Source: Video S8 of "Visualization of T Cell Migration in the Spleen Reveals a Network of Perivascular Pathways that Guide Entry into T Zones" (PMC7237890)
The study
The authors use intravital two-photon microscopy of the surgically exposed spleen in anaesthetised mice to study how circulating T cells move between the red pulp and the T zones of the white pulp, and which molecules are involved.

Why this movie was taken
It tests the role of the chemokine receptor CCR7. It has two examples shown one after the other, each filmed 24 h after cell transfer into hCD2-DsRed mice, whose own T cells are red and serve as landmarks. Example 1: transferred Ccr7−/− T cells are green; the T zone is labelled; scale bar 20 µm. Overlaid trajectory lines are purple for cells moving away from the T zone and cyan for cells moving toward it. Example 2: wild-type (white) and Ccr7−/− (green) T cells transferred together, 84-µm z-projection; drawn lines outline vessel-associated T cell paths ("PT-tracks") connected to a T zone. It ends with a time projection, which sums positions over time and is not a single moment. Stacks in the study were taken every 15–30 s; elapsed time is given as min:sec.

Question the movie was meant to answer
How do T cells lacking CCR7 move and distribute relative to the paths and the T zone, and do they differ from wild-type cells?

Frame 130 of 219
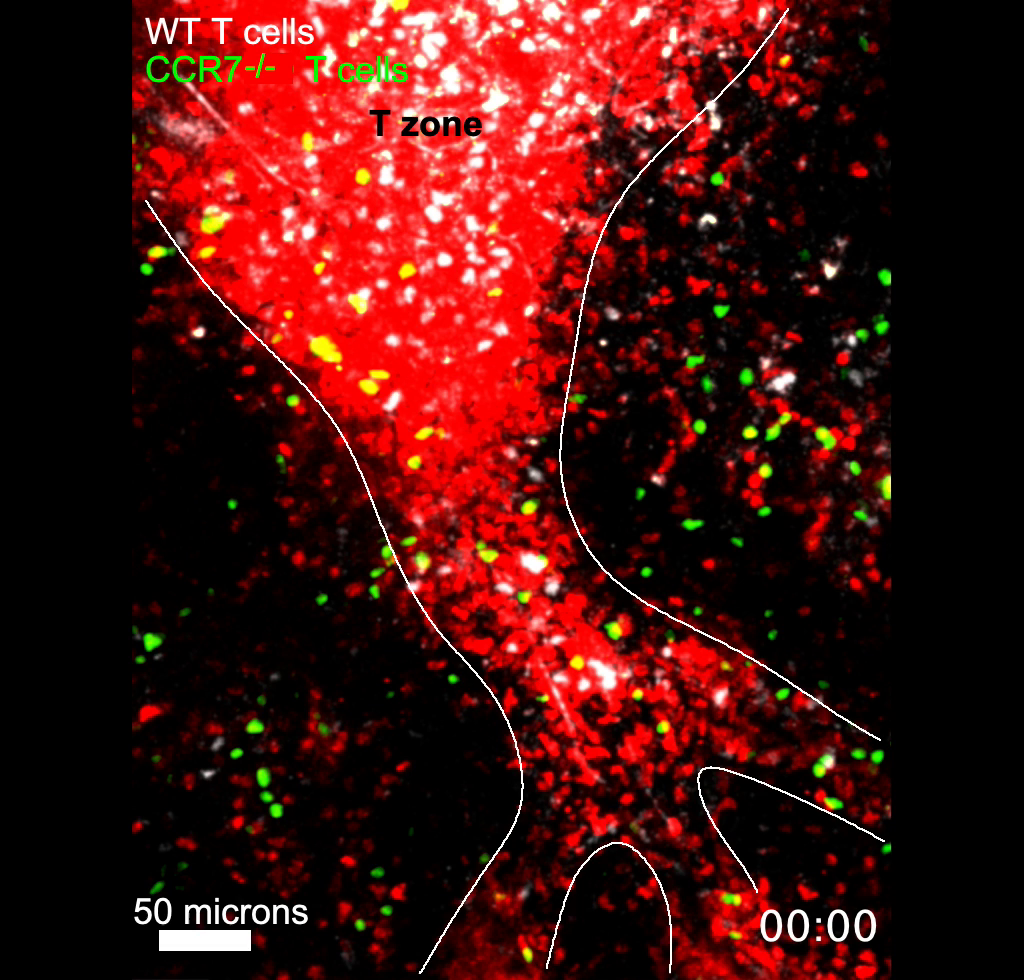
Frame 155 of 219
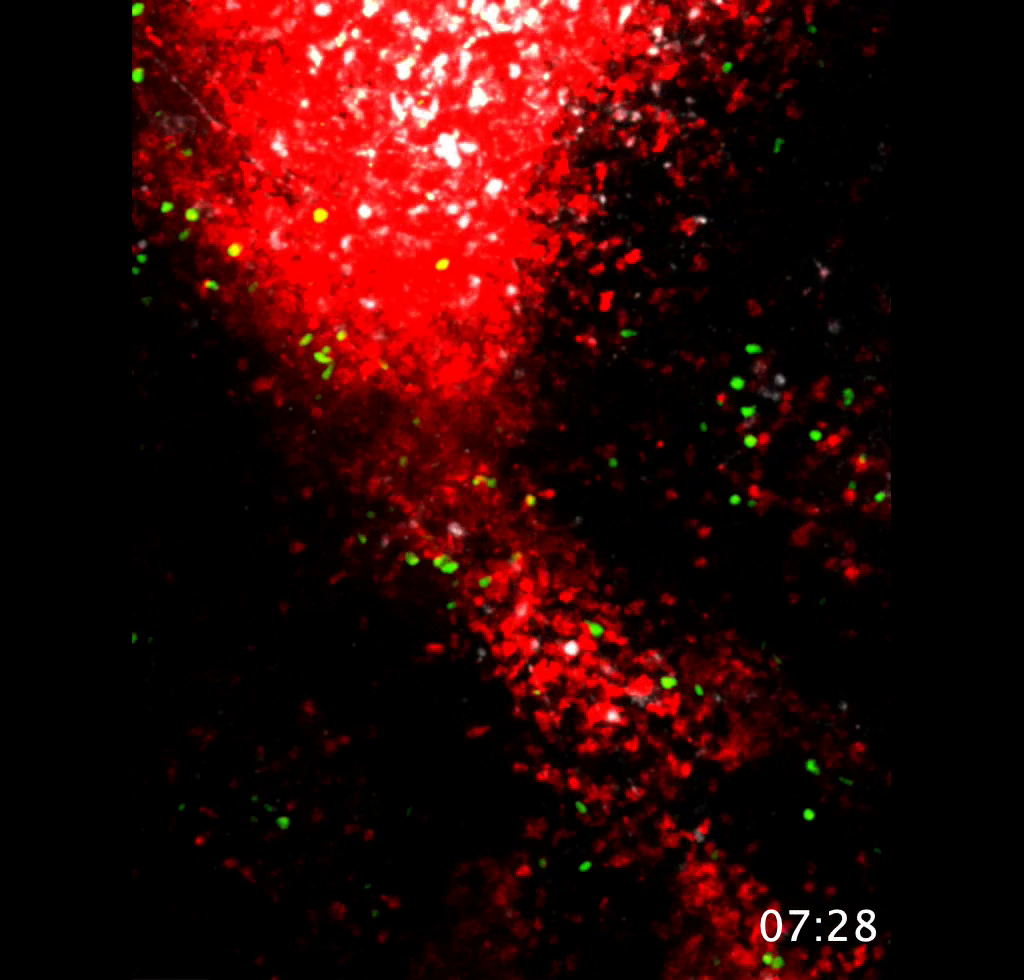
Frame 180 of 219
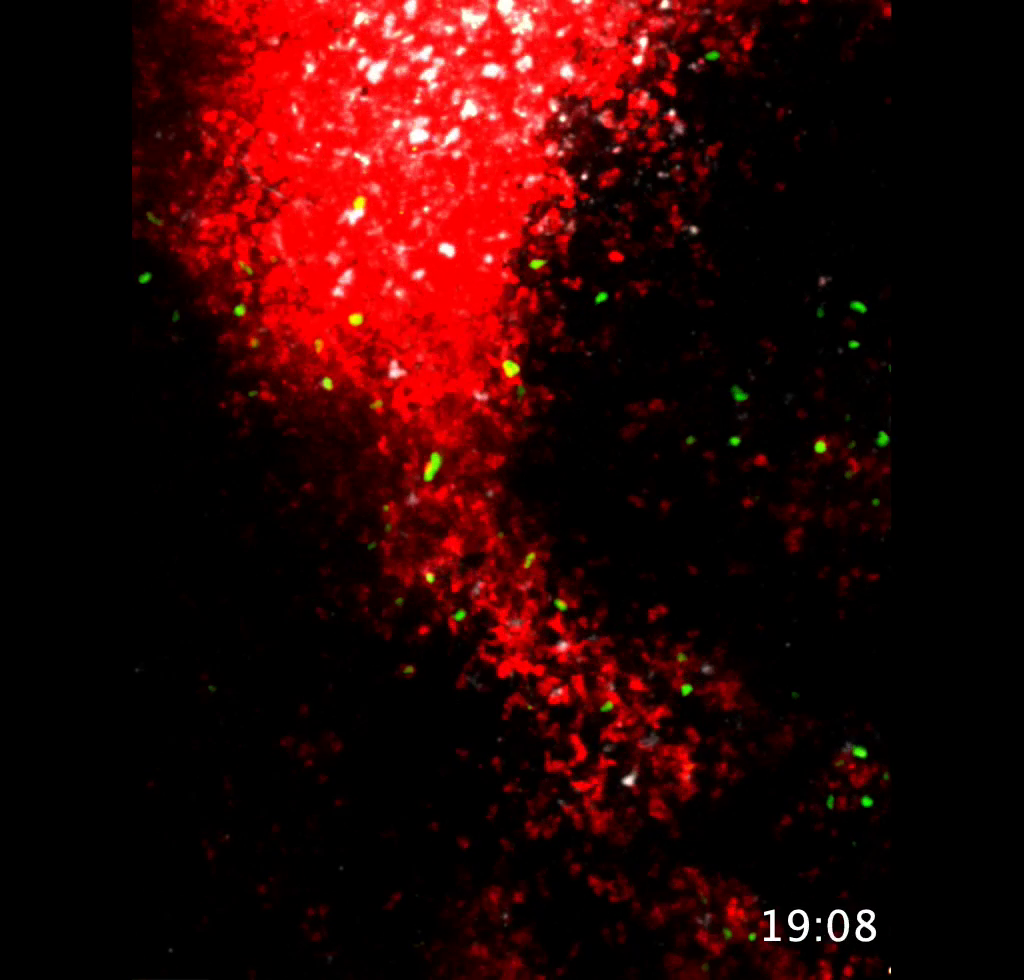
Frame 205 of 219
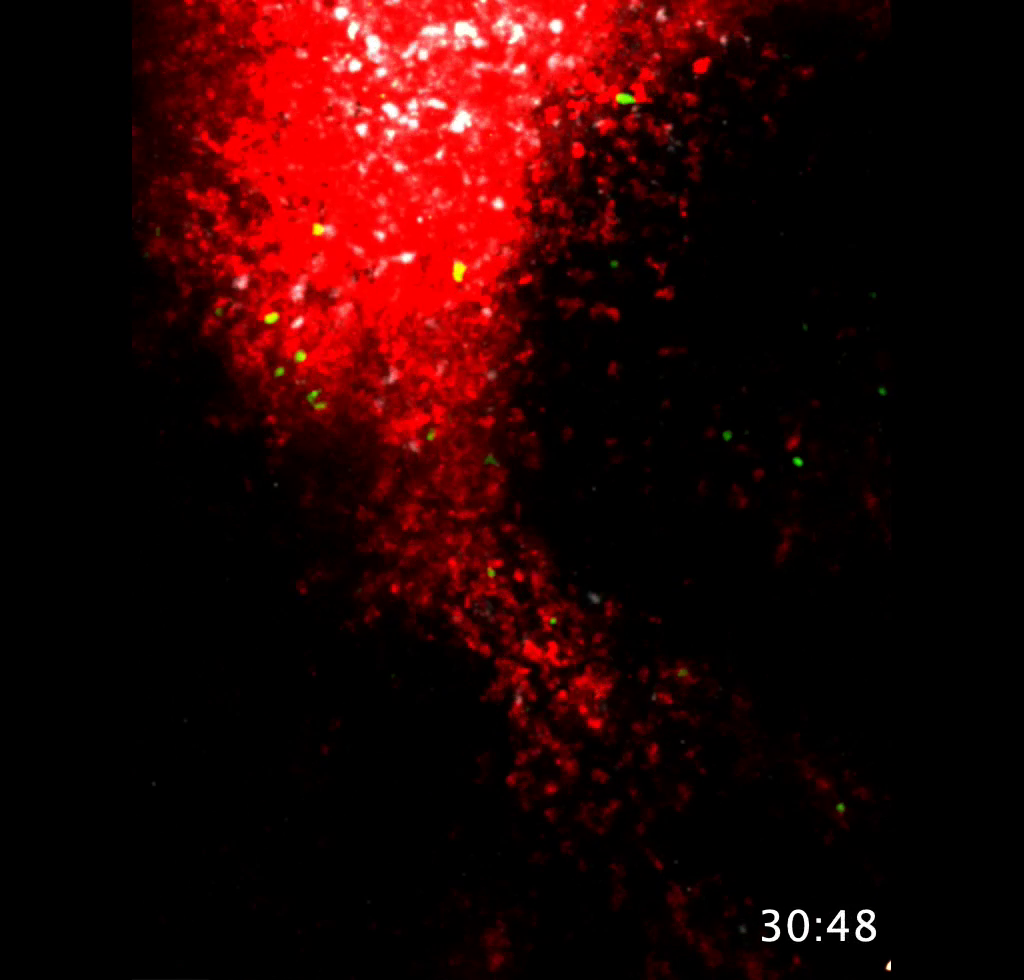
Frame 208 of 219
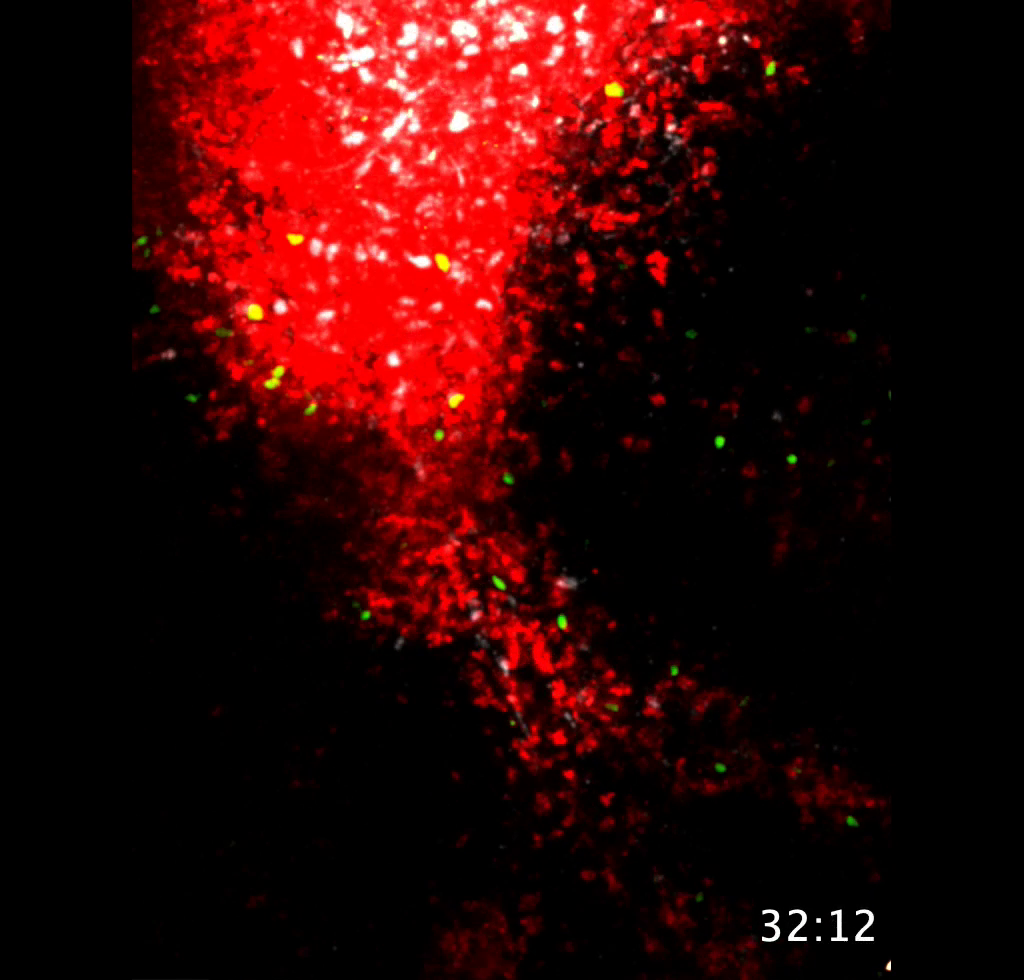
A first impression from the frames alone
Ccr7−/− cells occupy one outer shell of the T zone, leaving a layered and one-sided pattern. In the time projection, Ccr7−/− trails form a compact band along one flank and wild-type trails fill the core, with little mixing between them. The live frames place much of this band over the host-packed margin, not only outside it. Host T cells therefore occupy a rim that transferred wild-type cells use little and mutants favour. The opposite, ragged flank has no such band. Inference: the T zone may have an outer compartment (T-B border, marginal zone contact or arrival site) that holds T cells through a cue other than CCR7. Depth overlap and bright wild-type signal could exaggerate the layering.

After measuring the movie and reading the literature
CCR7-less T cells gather at T-zone rim
In one spleen field, T cells lacking CCR7 stay in the outer rim of the T zone, most densely at the lower left, while normal transferred cells fill its core; the paper already reports the rim build-up and suggests an opposing signal, and a flattened projection cannot show whether the mutants lie in the rim or above it.

The tests this claim most needs cannot be run: the movie is a flattened 84-µm projection without tissue markers, and there is no second co-transfer field. The one other mutant field, Example 1, shows no comparable band, though its counts are small.

T cells without CCR7 reach the splenic T zone but do not settle in it. In Example 2 this is plain. Of 31 mutant track fragments touching the left rim, 2 went deeper than 45 µm and none beyond 60; more moved outward (16) than inward (9). Going inward over 80 µm, mutant density falls from 8.6 to 1.8 per 10^4 µm² while wild-type density climbs from 8 to 39.

The one-sidedness is only partly right. The left shell holds 27 fragments and the right 7, but 25 of the 27 sit in the lower left, so this is a patch. The contrast shrinks to about twofold by the last third. The right flank is layered too, more weakly: mutants cover 16% of projection pixels just inside the edge and 1% beyond 20 µm, against 39% and 13% on the left.

What marks the patch is scarcity of wild-type cells. At equal host intensity they cover 4 per mille on the left and 33 on the right. Mutants there are about as dense as on the track leading in (25 and 21 per mille) and move similarly (7.0 and 6.2 µm/min). I infer failed entry rather than a special niche; neither mechanism was tested.

Optics may exaggerate the pattern. Host texture is hazier on the left and wild-type peaks dimmer, and the wild-type dye uses a separate excitation. A wild-type-poor margin in mmc8 (4% against 26%) is weak support, because those cells were imaged about 4 h after transfer, after integrin blockade.

The paper has the main finding. Figure 6A, from this field, marks the perimeter where mutants accumulate, on both flanks. The legend has them hovering above it, and the text proposes opposing signals that retain cells. Figure S5 puts them at the outer rim. What is left is the lower-left bias and the little-used host rim, in one field.

Verdict: partly confirmed, mechanism undecidable here, low interest. Three-dimensional distance profiles with dye swap and follicle and marginal-zone stains would settle it.

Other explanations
1) A true outer compartment held by a non-CCR7 cue (T-B border, marginal-zone contact, bridging channel). For: KO and WT oppose each other at matched host intensity; KO rarely leave inward. Against: more fragments move outward than inward (16 against 9), patch in the lower left only, KO no denser than on the track, absent in Example 1. No ligand, receptor or tissue marker tested. The authors raise opposing signals themselves. Probability 0.13.
2) Depth or display artefact as sole cause: CMAC (810 nm excitation; other dyes 930 nm) lost over hazy left tissue while bright CFSE cells lie above it. For: lower host texture, dimmer WT peaks, fading. Against: WT are readily seen further in on the same flank. mmc8 no longer counts as clean evidence against it, because of its timing and antibody treatment. Probability 0.1; likely a contributor.
3) Chance. For: one field, 27 against 7 non-independent fragments. Against: the left shell is occupied in 69 of 69 frames, and the authors call the co-transfer video representative of at least 4 mice and 6 videos, for accumulation and not for asymmetry. Probability 0.02 for accumulation; a serious possibility for asymmetry.

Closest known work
PMC7237890 (opened, the source) is the nearest: same field, rim accumulation, layering in the time projection and a proposed retaining cue. Left over: the lower-left bias and the host-rich rim that wild-type transfers use little.
PMC3654440 (opened in part): EBI2 places CD4+ dendritic cells in splenic bridging channels and CCR7 is linked to their move inward; comparable cues, different cell type.
PMC11845304 (opened in part): EBI2 and CCR7 ligands in lymph node entry; the EBI2 entry effect was not seen in spleen.
PMC4209793 (opened in part): resting, activated and memory CD4 T cells all accumulate in the splenic T zone; no Ccr7-/- cells in passages read.
PMC13721799 (opened in part): three-photon imaging of deep splenic T zones; a method that could test depth.

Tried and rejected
Drift as the cause: rejected, about 11 µm. Immobile or trapped mutants: rejected. A full one-sided shell: rejected, 25 of 27 fragments are lower left, and the right flank is weakly layered. Repeat in Example 1: failed; upper-flank KO density is 8.5 and 9.4 at 0-40 µm inside the edge and 14.1 and 18.4 deeper (3-4 cells per bin); the lower flank is too sparse. mmc8 as independent support: downgraded after reading its timing and treatment. mmc5: no usable flank. First script failed on a missing module. Literature searches found no other print report of one-sided Ccr7-/- rim localisation; the 1999 Ccr7-/- paper was not available to read.

